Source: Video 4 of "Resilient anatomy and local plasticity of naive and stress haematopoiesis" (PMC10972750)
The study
The authors develop antibody stains to image blood stem cells, progenitors and their daughter cells in mouse bones, map where they lie in normal and stressed marrow, and film sorted progenitors in culture.

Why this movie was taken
It is one of a set filming different stem and progenitor cell types, to look at how cells behave after division when taken out of the marrow. The cells here are CFU-E (erythrocyte colony-forming units, progenitors committed to making red blood cells), sorted from mice and plated in liquid medium with EPO, IL-3, IL-6, SCF and TPO. They were left about 12 h to settle, then imaged on a widefield microscope every 15 min. Single panel; cells appear green on a grey background. The paper does not say what the green reports, nor explain the small white square near the centre. The printed clock runs from 0 to about 24 h. Scale bar 100 µm.

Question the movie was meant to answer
When CFU-E divide in culture, where are the daughter cells relative to each other, and how does this change with time?

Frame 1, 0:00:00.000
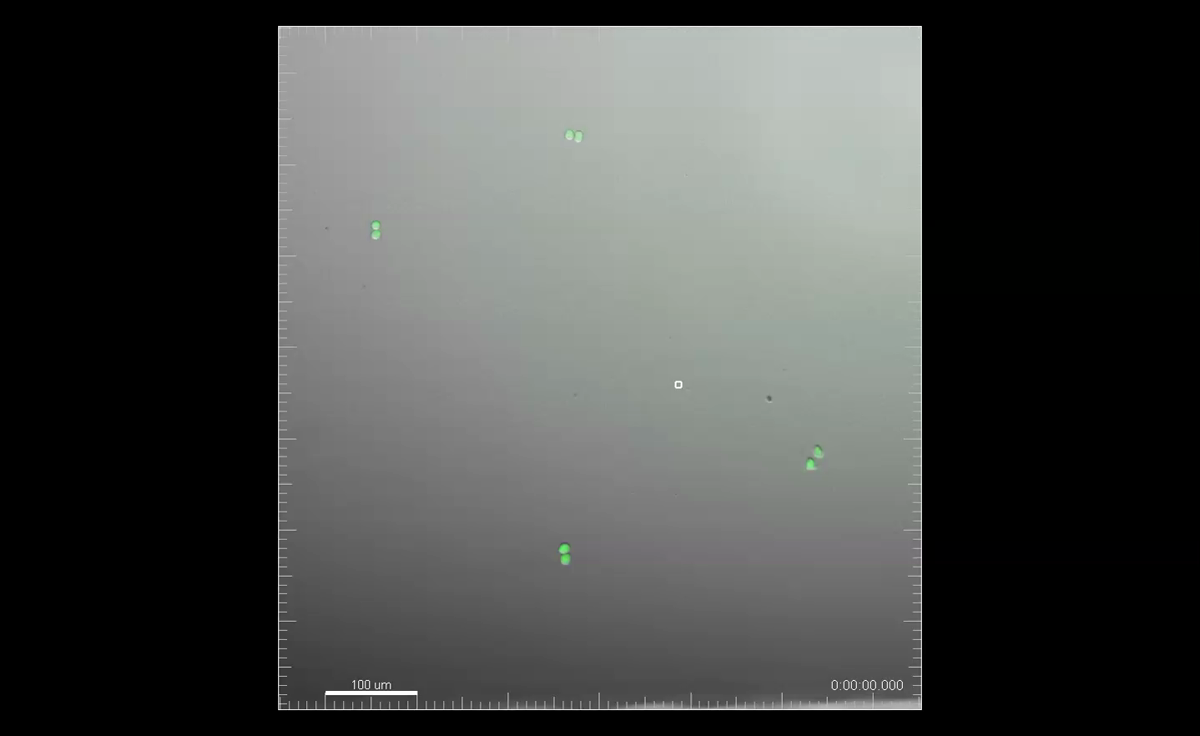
CFU-E are committed red-cell progenitors that depend on erythropoietin: signalling from its receptor through JAK2 and STAT5 keeps them alive, while SCF acting on KIT supports their proliferation. In other work they divide quickly, with cycles of well under a day, and make small clusters of erythroblasts that shrink and fill with haemoglobin. In marrow, stroma, vessels and macrophages can hold such families together. Here those neighbours are gone, so the movie asks whether daughters stay together through their own adhesion or simply for lack of movement, or instead drift apart.

The culture already consists of four isolated pairs, eight cells in all, each about 10 µm across. In three pairs the cells are rounded and touching; in the pair nearest the dark speck they are tapered and slightly apart, which could reflect early motility or loosening contact. The pairs lie more than 200 µm from one another, so each is probably two sisters from a division during the 12 h settling period, although that division was not filmed and chance doublets remain possible. All eight cells carry the fluorescent signal, but its identity is not given, so differences in brightness cannot be read as differences in maturation.

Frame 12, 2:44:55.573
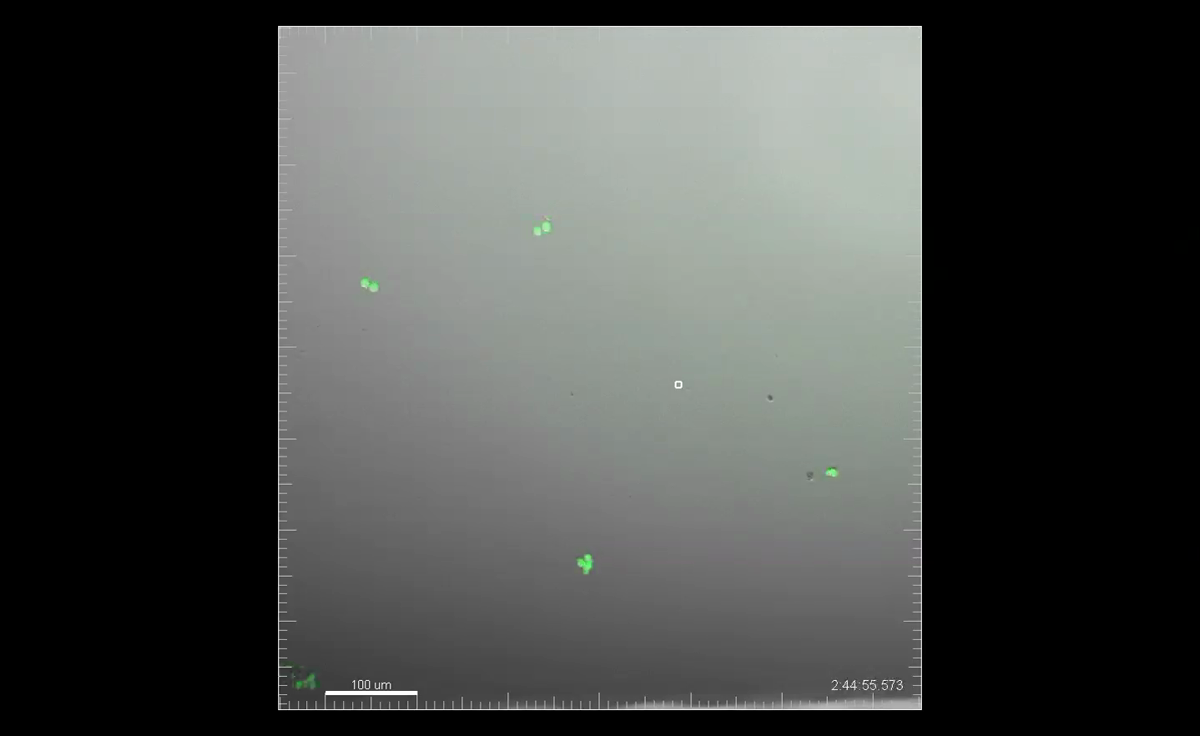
The two cells of the lowest pair divide almost together, one between 0:30 and 0:45 and the other by 1:00, giving four smaller cells. That synchrony fits sisters sharing a cell-cycle clock and strengthens the earlier kinship guess. The four stay in contact while rearranging between rings, open chains and tighter clumps, so their contacts are probably adhesive but loose enough to let cells slide and pivot.

The two upper pairs have not divided. They travel roughly 60 and 110 µm and turn, yet stay together. Gentle flow could carry them, so displacement alone does not show crawling.

The tapered pair behaves differently: its cells separate to about 35 µm, then touch again by 1:45, suggesting independent motility. The smaller of them then dies, most likely: by 2:15 a dark, signal-free remnant sits exactly where it had been, and the labelled area of the pair falls in one step to that of a single cell. Losing all its label within 15 minutes suggests the cell's membrane gave way. The surviving partner lies beside the remnant with an irregular outline.

A dim cluster of about four touching cells has also entered from outside the field. It is probably another small clone, though its divisions were not filmed, and it shows that proximity will not always mean kinship.

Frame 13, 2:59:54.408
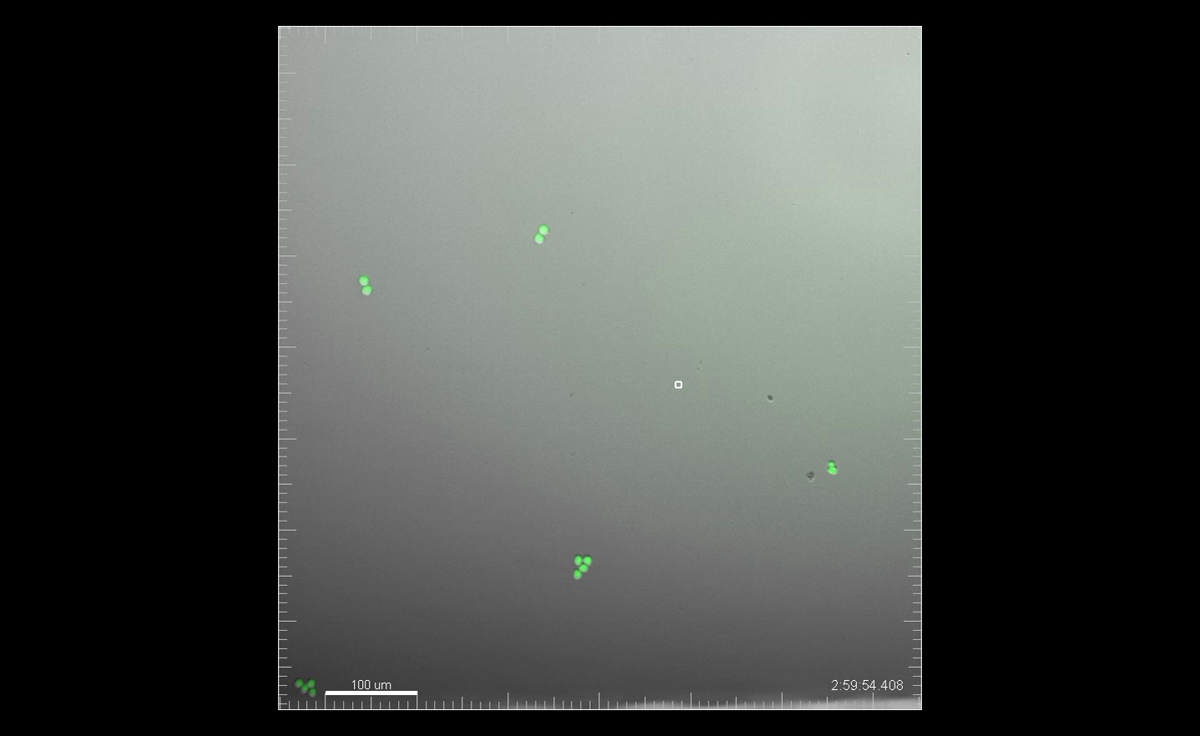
The families stay together over these 15 minutes while their cells change places, and no division is visible. The four granddaughters of the lowest pair now form a branched chain, each still touching at least one relative; the tighter clump seen just before was partly poor image detail. This supports contacts that hold yet let cells pivot. The two upper pairs turn through large angles, shift only a few micrometres and remain joined. Rotation could come from weak motility or medium currents, so it does not settle which.

The last labelled cell of the tapered pair, beside the dark remnant, now resolves into two touching bodies, one smaller. Their combined labelled area is still only about that of one cell, so they do not look like both original cells overlapping, and the death of its partner still stands. The two bodies could be a cell that is lobing or starting to fragment, or an unequal-looking division.

The incoming quartet is clearly four rounded cells in contact, and its shape opens and closes much as the lowest family's does.

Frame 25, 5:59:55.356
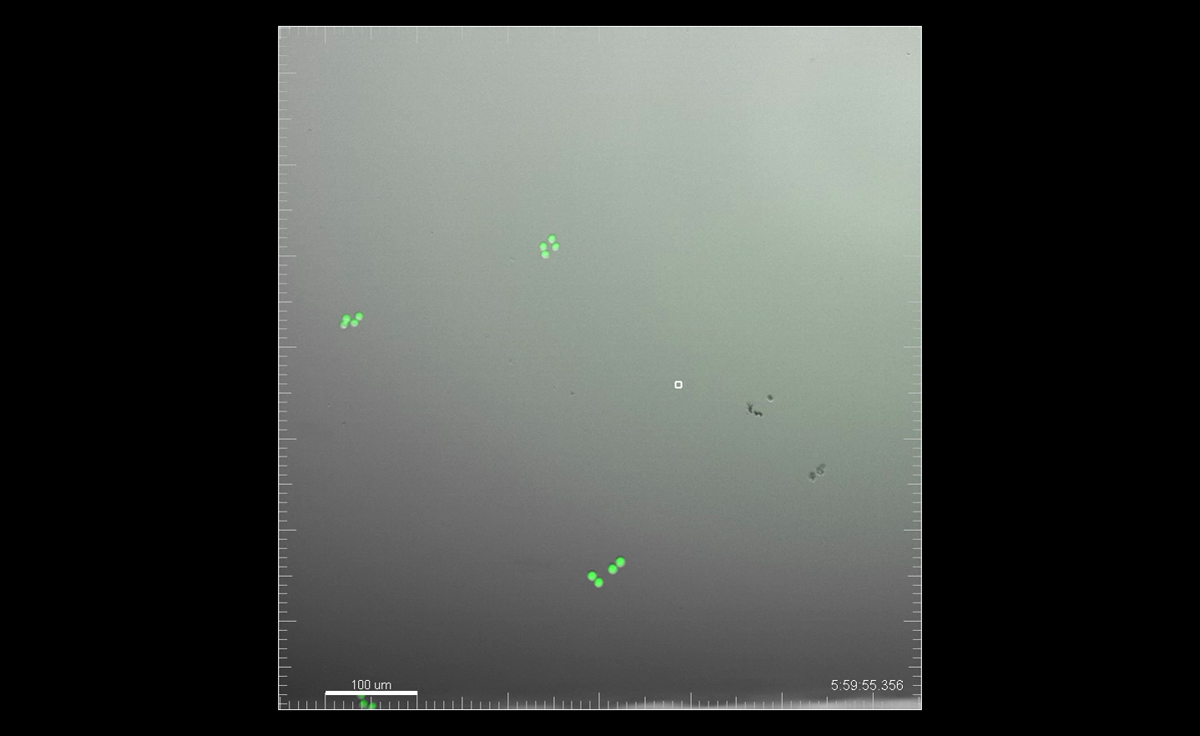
Both upper pairs now divide, with sisters going nearly together: the pair nearer the edge between 4:45 and 5:00, the other between 5:00 and 5:15. Division of both cells within a single 15-minute step again fits sisters sharing a cell-cycle clock, while the roughly 4 h lag behind the lowest family suggests the clones simply began out of phase. The new quartets stay clustered.

The lowest quartet splits into two touching doublets by 3:45. Their centres stay about 25-35 µm apart, so contact within a doublet holds better than contact between them. The earlier shuffling hides whether each doublet is a sister pair.

The last labelled cell of the tapered pair dies: its signal is almost gone by 3:15 and absent by 3:30, leaving a second dark remnant beside the first. Each cell of that pair thus lost its label within a single 15-minute step, over an hour apart, as expected if the membrane fails and the label leaks out. A signal-free clump enters from the edge and travels about 200 µm while the two remnants hardly move; if it is debris, currents can carry loose objects here but not attached ones.

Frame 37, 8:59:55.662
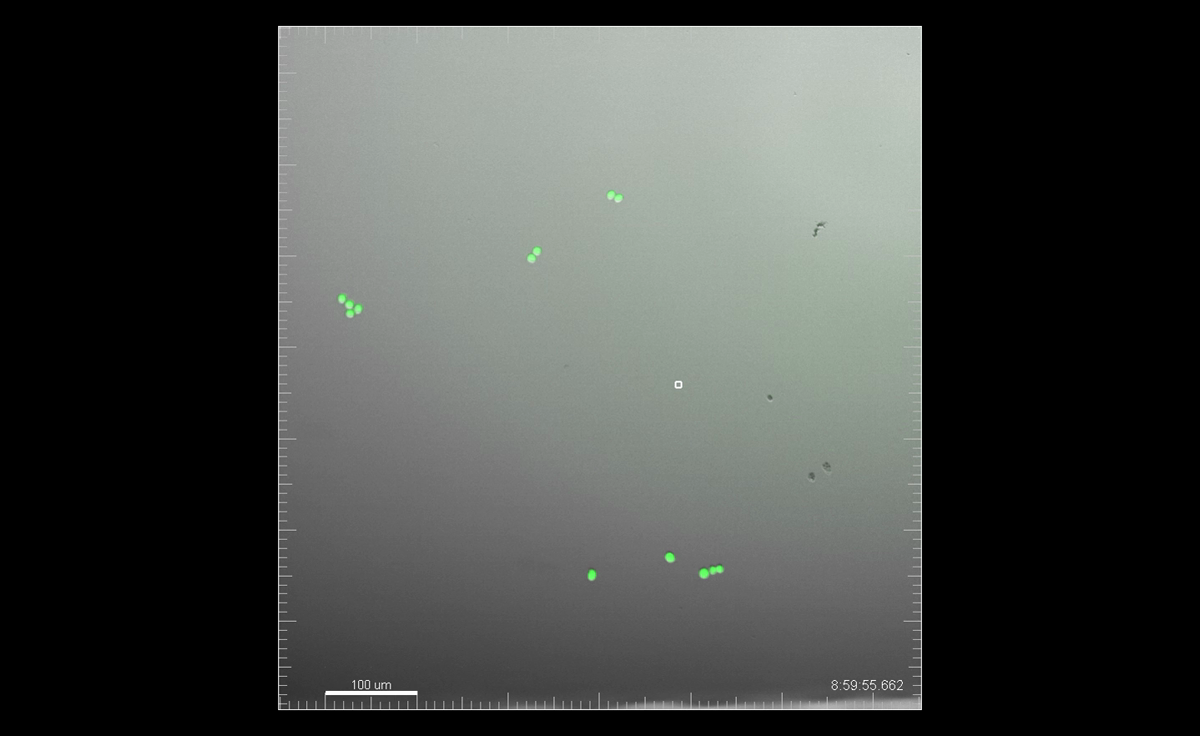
Two families now disperse, so kinship alone does not hold CFU-E daughters together. The upper quartet splits into two doublets around 7:00; they move to about 100 µm apart by 8:00 and then stay there. The lowest family's doublets also draw apart, and by 8:00 one has itself opened, its cells reaching almost 90 µm by 9:00. Contact within a doublet is therefore also breakable, though usually the last to go. The quartet near the edge still rearranges as a touching group, and the dim quartet drifts out of the field by about 7:45 still clustered.

One cell in the lowest family's intact doublet divides between 8:45 and 9:00, leaving two small daughters in a row with their larger, undivided relative. That puts its cycle at roughly 8 h, fast as expected for EPO- and SCF-driven progenitors; in mice, added EPO shortens the cycles of early erythroblasts (PMC8683474).

The departing cells and the debris head broadly toward the same side while some relatives stay put. Currents acting on unequally anchored cells could explain this, as could crawling.

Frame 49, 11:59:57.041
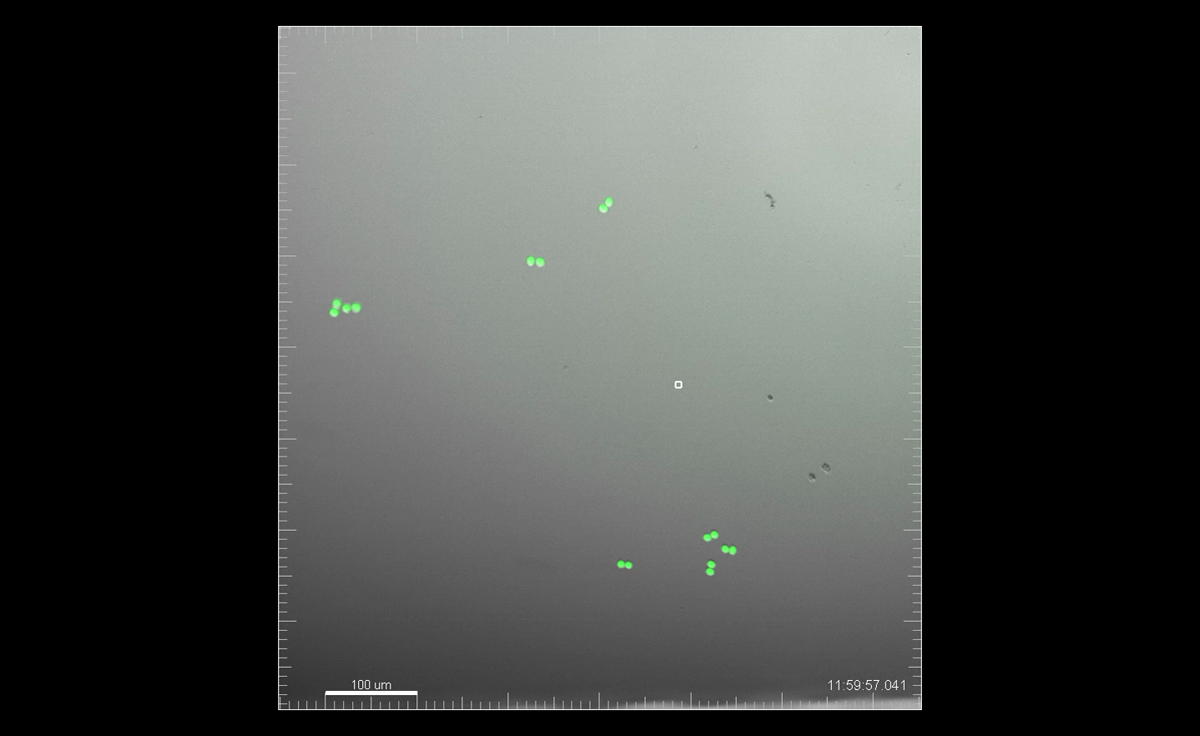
The remaining three granddaughters in the lowest family divide, completing its second filmed round: the large cell beside the new daughters by 9:15, the nearer lone cell by 9:30 and the far one by 9:45. All four thus divide within an hour, a cycle of roughly 8-9 h. The separated cells keep nearly the same time, suggesting inherited cycle timing rather than contact, although the shared medium could contribute.

The two lone cells give the clearest view yet of parentage: each divides with no relative touching it, so its doublet is certainly a pair of sisters. Both sister pairs are still in contact at 12:00, more than 2 h after birth.

Dispersal is partly reversible: the nearer sister pair reaches the foursome around 10:15, then the six cells resolve into three close doublets by 11:00. The far pair also moves toward them but remains over 90 µm away. Final spacing therefore understates how far relatives have wandered.

The upper doublets pivot about 100 µm apart, and the edge quartet rearranges in contact; neither family divides. The debris clump now drifts opposite to the lowest family's moving doublets, so one uniform current cannot explain both; local flows or crawling could.

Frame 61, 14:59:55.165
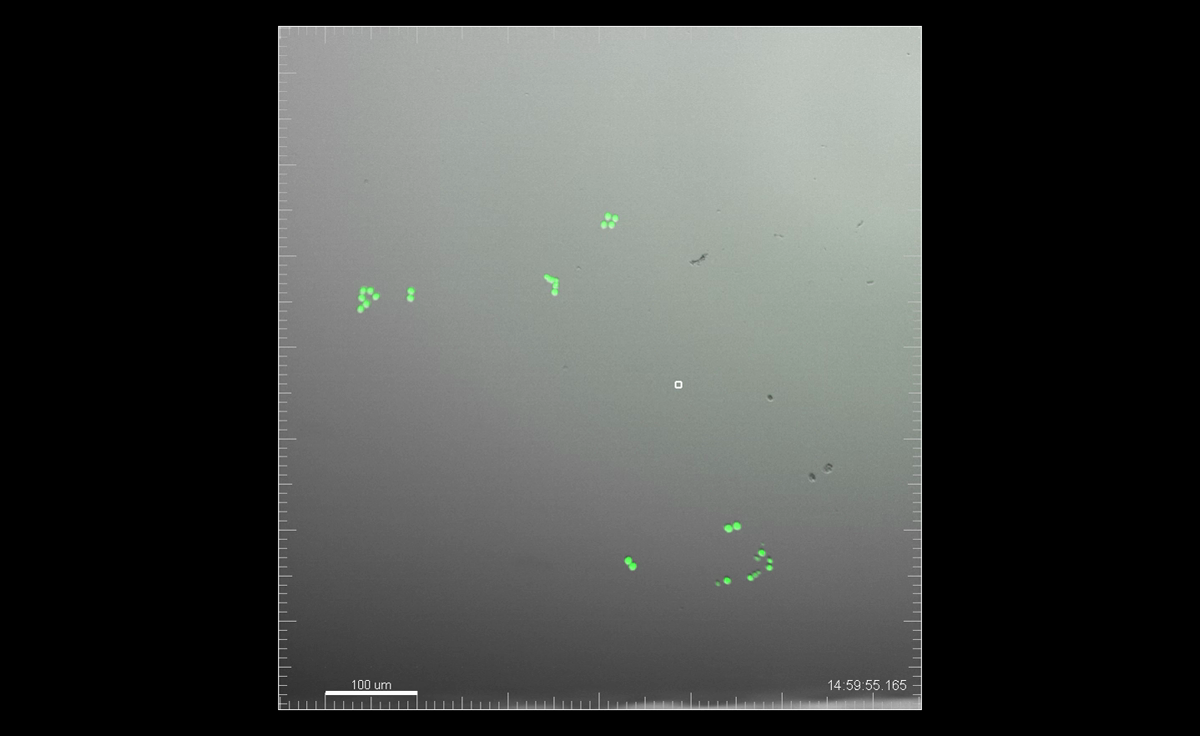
The two upper families begin to divide again, with relatives keeping similar time even when apart. The edge quartet divides between about 13:00 and 14:15, giving eight cells. The upper family's far doublet divides between 14:00 and 14:30 into a touching foursome, about 9 h after its last division. Because families in the same medium divide hours apart, shared medium alone cannot set this timing, which favours inherited cycle state. The doublet nearer the edge family changes shape half an hour later, but at 15:00 it is a bent chain of unequal lobes, so a clean division is not seen there. Soon after dividing, the edge family sheds a doublet, which lies about 40 µm from the six relatives still in contact.

The lowest family splits in fate. One doublet starts to break into unequal fluorescent bodies between 13:00 and 13:15, and a second follows by 13:45, about 4 h after birth; the pieces then scatter. All four failing cells descend from the doublet that never opened in the previous generation. The two sister pairs born from the lone cells stay intact, one of them only about 35 µm from the failing cells. Apoptosis is likely, perhaps from failing survival signals. Enucleation also gives unequal bodies, but seems early for CFU-E; very unequal division remains possible.

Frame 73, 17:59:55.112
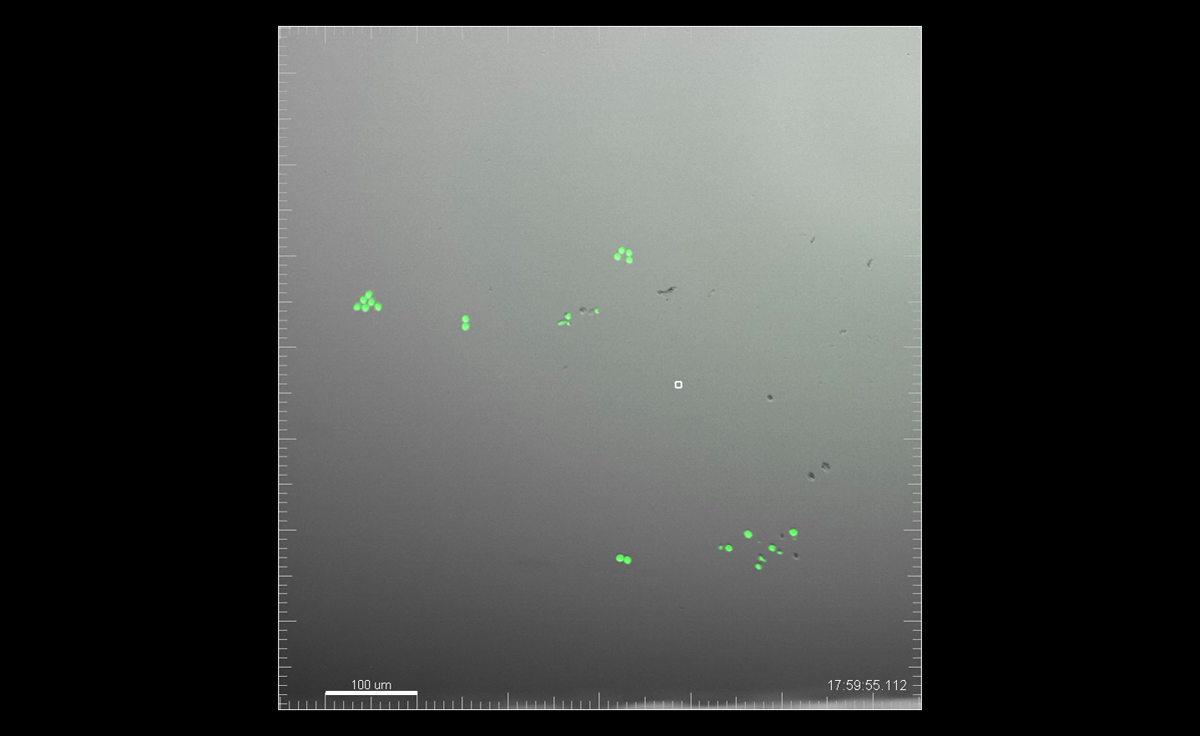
Death now splits the upper family as it did the lowest: by 15:15 the doublet nearer the edge family has become two groups, each with one larger and two smaller bodies, while its cousin foursome stays rounded and in contact. The break-up comes at the time this doublet was due to divide, so the cells may have failed in or just after mitosis. Dark, signal-free remnants appear among the lowest family's fragments by 17:00 and among these pieces by 18:00. This loss of label favours apoptosis over enucleation or unequal division, though there is no death marker. Whole groups of close relatives fail together, so an inherited weakness is plausible; CFU-E survival is known to depend on the balance of EPO and Fas signals (PMC9883265).

Among survivors, separation continues without new divisions. The edge family's doublet moves from about 40 to 95 µm from its six relatives, pivoting but never parting, while the six pack together. In the lowest family the nearer pair of known sisters opens by 16:00, about 6.5 h after birth, and reaches about 50 µm; the far sister pair holds. These cells are 8-9 h past division, so another round may be near. Debris also drifts about 50 µm, so crawling remains unproven.

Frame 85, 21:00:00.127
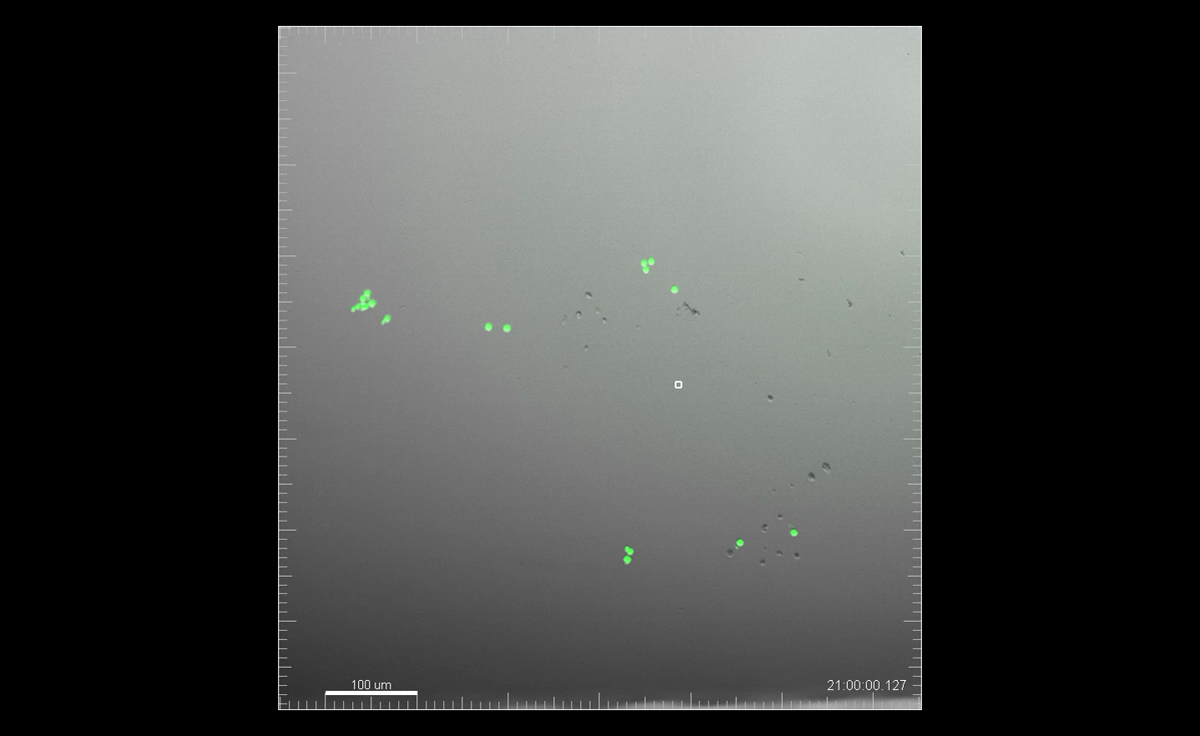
Death now takes the rest of two groups that were already failing. The dying upper fragments lose all signal by 18:15 and the lowest family's by 19:30, leaving dark remnants. The lowest family's pieces go dark one at a time, each within about 15 minutes, although they had stayed bright for hours after breaking up. That order, fragments first and leakage later, fits apoptosis followed by secondary necrosis, the known fate of apoptotic cells that phagocytes do not clear (PMC13631255); none are evident here.

The edge family's packed six change from 19:30, when one becomes two small bodies; by 21:00 several are small or lobed. One rounded cell pulls away from 19:45 and becomes two-lobed at 21:00. This could be a third division, only about 6 h after the last, or early fragmentation. Their cousin doublet stays rounded.

Contact keeps failing among survivors. One cell leaves the healthy upper foursome after 18:30 and ends about 40 µm from its three relatives, and the edge family's doublet finally opens to about 20 µm. These cells and the debris clump drift broadly the same way, so a local current probably contributes.

In the lowest family's far sister pair, one cell becomes two small bodies of near-equal size by 19:45, about 10 h after birth, probably a late division. One of its parted cousins sheds a tiny labelled piece but stays rounded.

